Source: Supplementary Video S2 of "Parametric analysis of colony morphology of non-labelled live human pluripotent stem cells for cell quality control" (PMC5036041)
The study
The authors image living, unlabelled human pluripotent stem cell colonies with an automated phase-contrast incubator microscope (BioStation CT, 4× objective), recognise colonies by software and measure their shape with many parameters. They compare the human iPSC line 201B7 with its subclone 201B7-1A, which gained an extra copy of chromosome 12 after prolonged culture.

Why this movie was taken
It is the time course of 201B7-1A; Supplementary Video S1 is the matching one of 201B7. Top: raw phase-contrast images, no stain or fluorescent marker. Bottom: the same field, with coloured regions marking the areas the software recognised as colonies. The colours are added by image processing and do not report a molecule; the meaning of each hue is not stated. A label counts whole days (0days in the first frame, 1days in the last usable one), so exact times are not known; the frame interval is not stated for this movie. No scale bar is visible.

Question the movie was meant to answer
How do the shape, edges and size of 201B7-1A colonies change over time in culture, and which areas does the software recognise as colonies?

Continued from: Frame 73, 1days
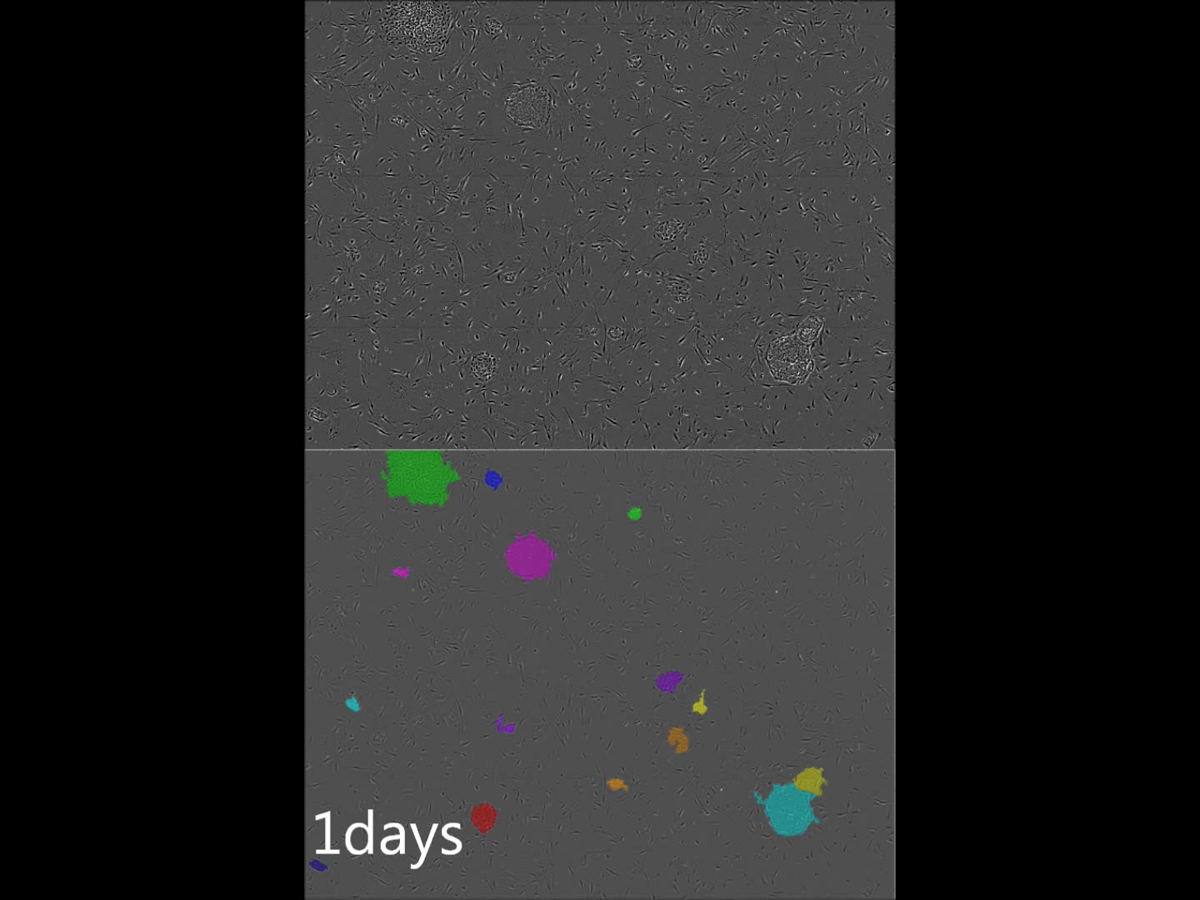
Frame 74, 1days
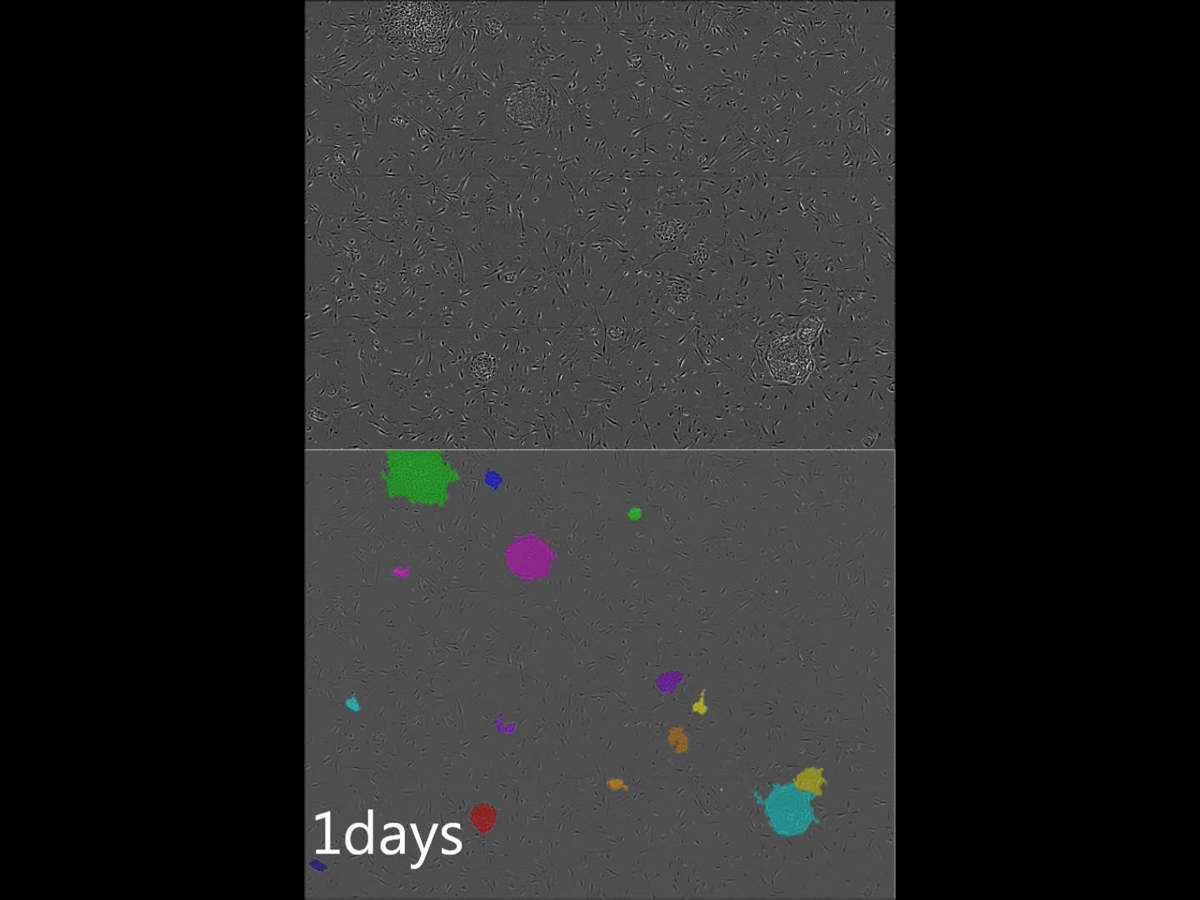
The 201B7-1A colonies did not visibly grow, spread or fuse over this interval. All fifteen recognised colonies keep their outlines, and the spindle cells around them hold their positions, so this is most likely the same recorded time point still being held. It adds no evidence about division, migration or the extra chromosome 12.

The round colony's main body still looks fairly round in phase contrast, with spindle cells lying close to its edge where the recognised area carries its small bumps. This is the same image as before, so it repeats the case for attached feeders without adding to it. The large colony and its small neighbour still share a border and keep a waist between them, so contact is supported but merging into one epithelium is not.

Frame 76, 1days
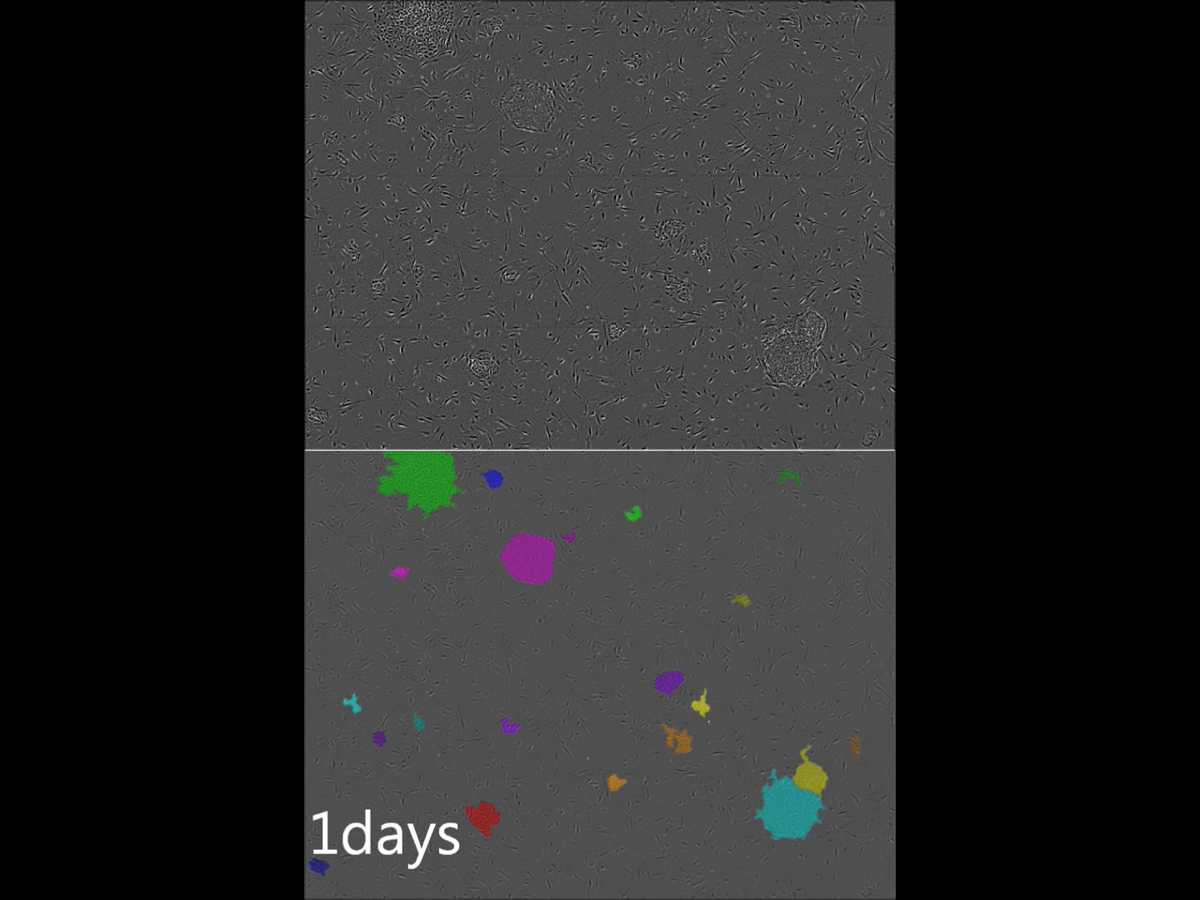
The 201B7-1A colonies have spread outward again, but at different paces. The round colony gains about 30% in area, against about two-thirds at its last step, and the edge island about 15%, whereas the large colony gains nearly 40%, as much as before. Growth is therefore not slowing across the culture, and the time between recordings is unknown. The round colony's phase rim is a little fainter, which fits continued flattening, although the shares of flattening and division cannot be separated.

Its recognised margin is now mostly smooth, and spindle cells have rearranged, which supports attached spindle cells rather than lasting protrusions as the source of the earlier bumps. The edge island's outline is more ragged, but in phase contrast its granular sheet continues into some of the notches, so part of the raggedness is incomplete tracing. The small neighbour of the large colony gains a thin tail that is probably a spindle cell.

The rim between those two touching colonies is less distinct in phase contrast, as expected if their cells are beginning to join, but the software still separates them.

Six more areas are recognised, making twenty-one. Two match existing compact clusters; several of the others lack a clear colony body and are probably grouped spindle cells.

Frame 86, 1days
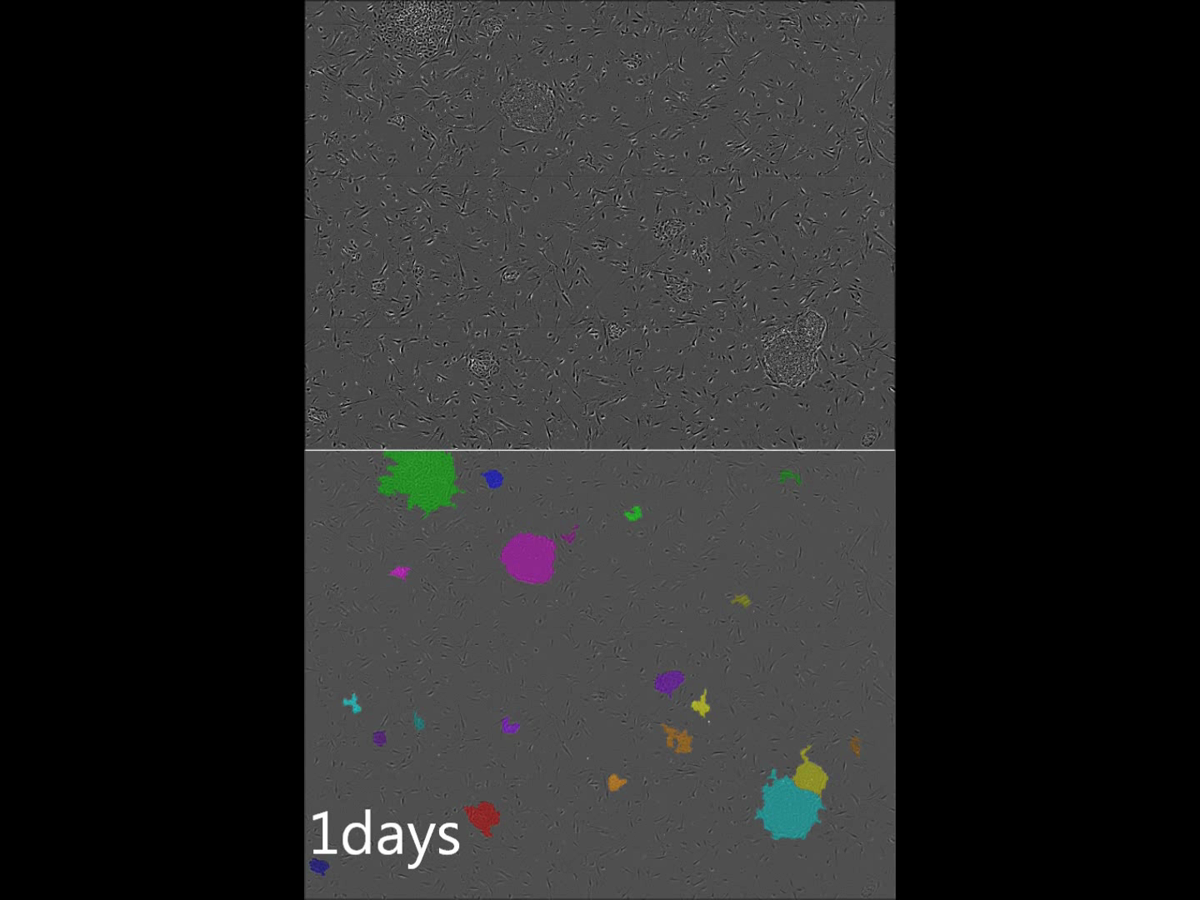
The 201B7-1A colonies did not visibly grow, spread or fuse over this interval. All twenty-one recognised areas keep their outlines and the spindle cells hold their positions, so this is most likely the same recorded time point being held, and it says nothing about whether colony growth is slowing. The large colony and its small neighbour stay in contact, with a notch at their junction and no further sign of merging into one epithelium.

The held image does show that recognised area is an imperfect proxy for iPSCs. A compact cluster near the lower right corner looks like a small colony in phase contrast but is left out, while several accepted areas elsewhere show only loosely grouped spindle cells. The software probably responds to local texture, which crowded feeders can mimic, so the rising count of recognised areas should not be read as colony formation.

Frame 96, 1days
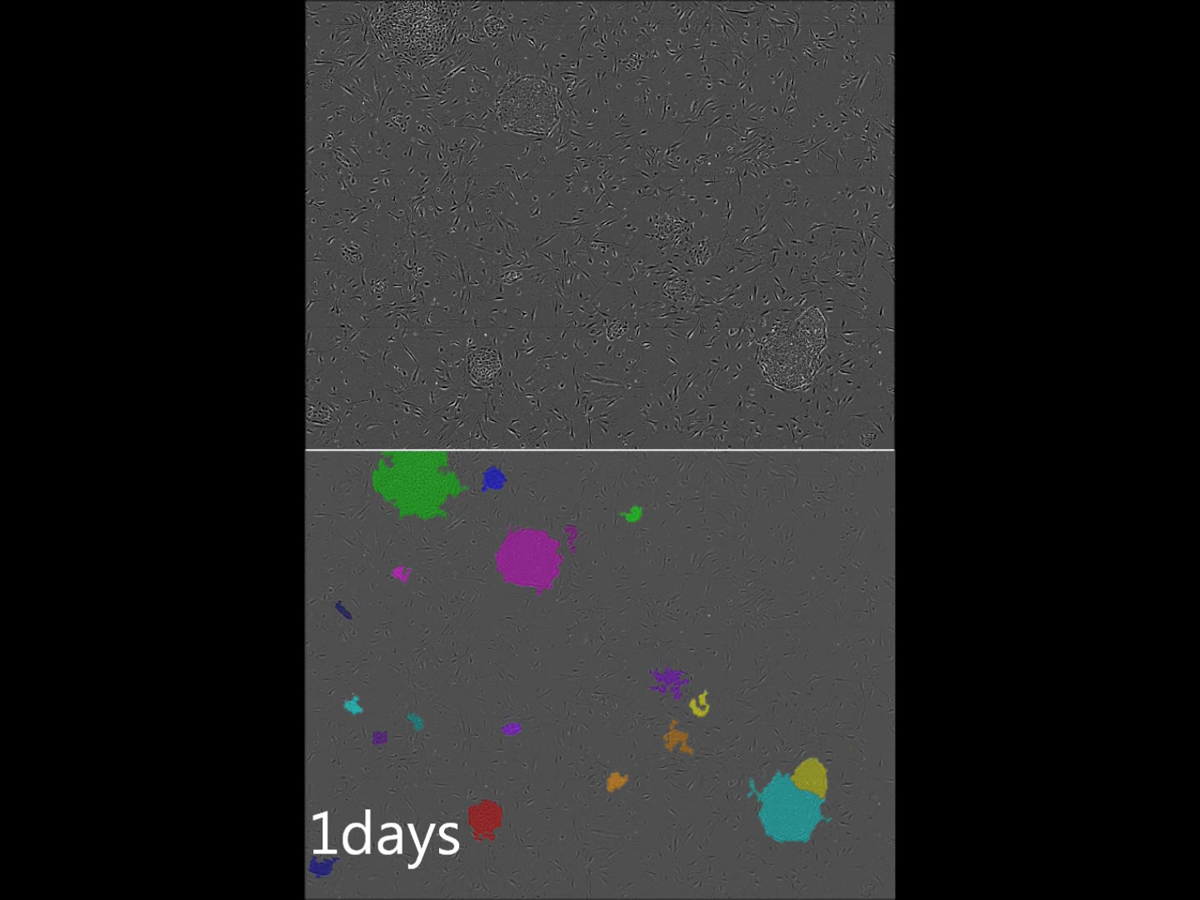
The 201B7-1A colonies have spread again, and the spindle cells between them have rearranged, so this is a new time point. The round colony gains roughly 40% in area and the lower-left colony more than a third, the latter looking rounder and fuller in phase contrast. The edge island gains about 20%, and the large colony and its neighbour only about 12% each. The round colony gains more and the large one less than at the last step, so the colonies do not slow or speed up together; unknown recording intervals prevent a true rate comparison. Small bumps return to the round colony's trace where spindle cells lie against it.

The small neighbour of the large colony loses its tail, supporting an attached spindle cell. The pair's outer margin now runs more continuously in phase contrast with a shallower notch, as expected if cells are filling the gap and coupling across the contact. This is stronger evidence for fusion, though the software still draws a border and junctions remain invisible.

Recognised areas fall from twenty-one to nineteen: three loose groups of spindle cells drop out, consistent with transient crowding, and one thin streak appears where a small unrecognised cluster already lay. One formerly compact cluster right of centre now looks looser and is traced as branching fragments; its cells may be dispersing or mixing with feeders.

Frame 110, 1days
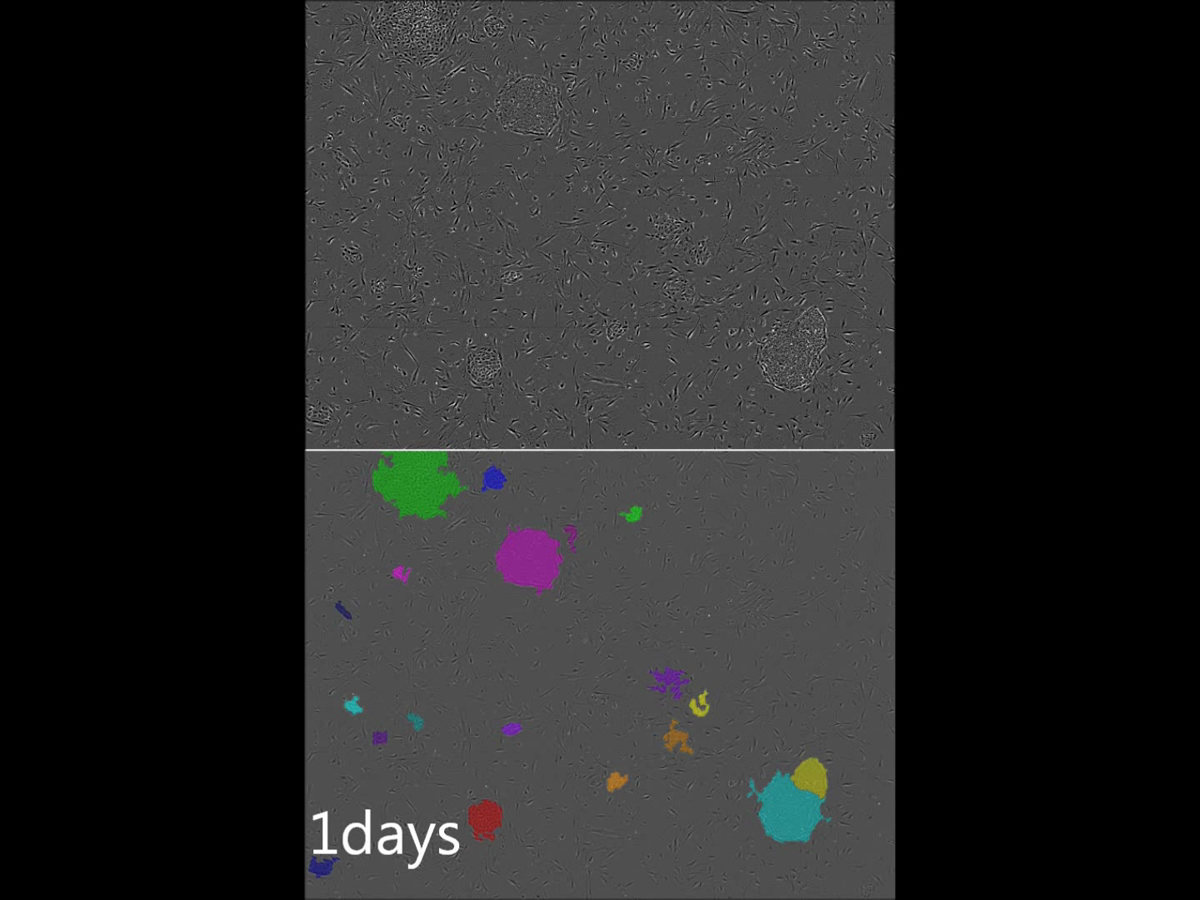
The 201B7-1A colonies did not visibly grow, spread or fuse over this interval. All nineteen recognised areas keep their outlines and the spindle cells hold their positions, so this is most likely the same recorded time point being held and adds nothing about growth rate. The large colony and its small neighbour still share a nearly continuous outer margin with a shallow notch, so fusion remains likely but unproven.

The cluster right of centre deserves a more cautious reading than I gave it. In phase contrast its cells still lie together as a loose patch, while the software traces only branching fragments of it; the nearby hook-shaped area likewise covers just part of a rounded cluster. The fragments may therefore reflect incomplete recognition of a thin or loosely packed colony, and dispersal or mixing with feeders is only one possibility. Outward movement of individual cells would be needed to support it, and none is visible here.

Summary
Human iPSCs of the 201B7-1A subclone grow as cohesive colonies among spindle cells, probably fibroblast feeders. Division, cell flattening and margin movement enlarge a colony, while cohesion probably keeps it together. On day 0 the colonies are small, and several have the bright phase rim of compact, raised cells. They then expand in five steps because the movie holds each of six recorded time points; the held images are not growth arrests. As the round colony spreads, its rim dims, and by the end of the day-1 frames it covers nearly eleven times its starting area, about 3.4 doublings. In other work iPSCs divided about every 15 hours (PMC10878516) and a trisomy 12 embryonic stem cell line doubled in about 28 hours (PMC11126453), so in under two days division could supply a large part of this, with flattening probably adding the rest. The large colony near the lower right corner touches its small neighbour by the first day-1 time point, and their outer margin later becomes almost continuous, suggesting fusion. Several small clusters enlarge much less. No label reports junctions, pluripotency or chromosome 12.

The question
The movie answers this partly. Colonies clearly enlarge from the first day-0 recording to the last day-1 recording: the large colony and its neighbour each about sevenfold, and the visible part of the edge island more than fourfold. The round colony stays nearly circular; the bumps that come and go on its trace mostly lie on adjoining spindle cells. The edge island's ragged fringe likewise partly reflects included spindle cells and incomplete tracing. Recognised areas number four, seven and eight on day 0, then fifteen, twenty-one and nineteen on day 1. Most additions were existing clusters crossing a detection threshold, but some day-1 areas are probably grouped spindle cells, and loose colonies are traced incompletely. Growth rates cannot be measured without recording intervals. In the matching 201B7 movie, which also has three recordings under each day label, a round colony enlarges roughly nine- to tenfold, so these two fields give no clear sign that the extra chromosome 12 speeds expansion; many colonies with known times would be needed.

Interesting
Colonies in one dish expand unequally: the round colony enlarges nearly elevenfold, while the compact cluster near the lower right corner only roughly doubles by eye. Starting size, stress or cell-to-cell differences could set this. I am confident of the difference, not its cause; tracking nuclei with a live reporter, then staining for OCT4 and counting chromosome 12 by FISH, would test it.

Packing also differs. The edge island is coarsely granular throughout, and the cluster right of centre changes from compact to loose, whereas the round colony becomes finely textured. This could reflect early differentiation, weak cohesion or thin spreading. I am moderately sure of the textures; E-cadherin, OCT4 and differentiation-marker staining would separate these.

The large colony and its neighbour largely lose their waist after contact, possibly as cells form junctions and rearrange across the border. Fusion is likely but unproven. Labelling two colonies differently and imaging mixing and E-cadherin at the border would test it, and show whether merged colonies combine genetically different cells.

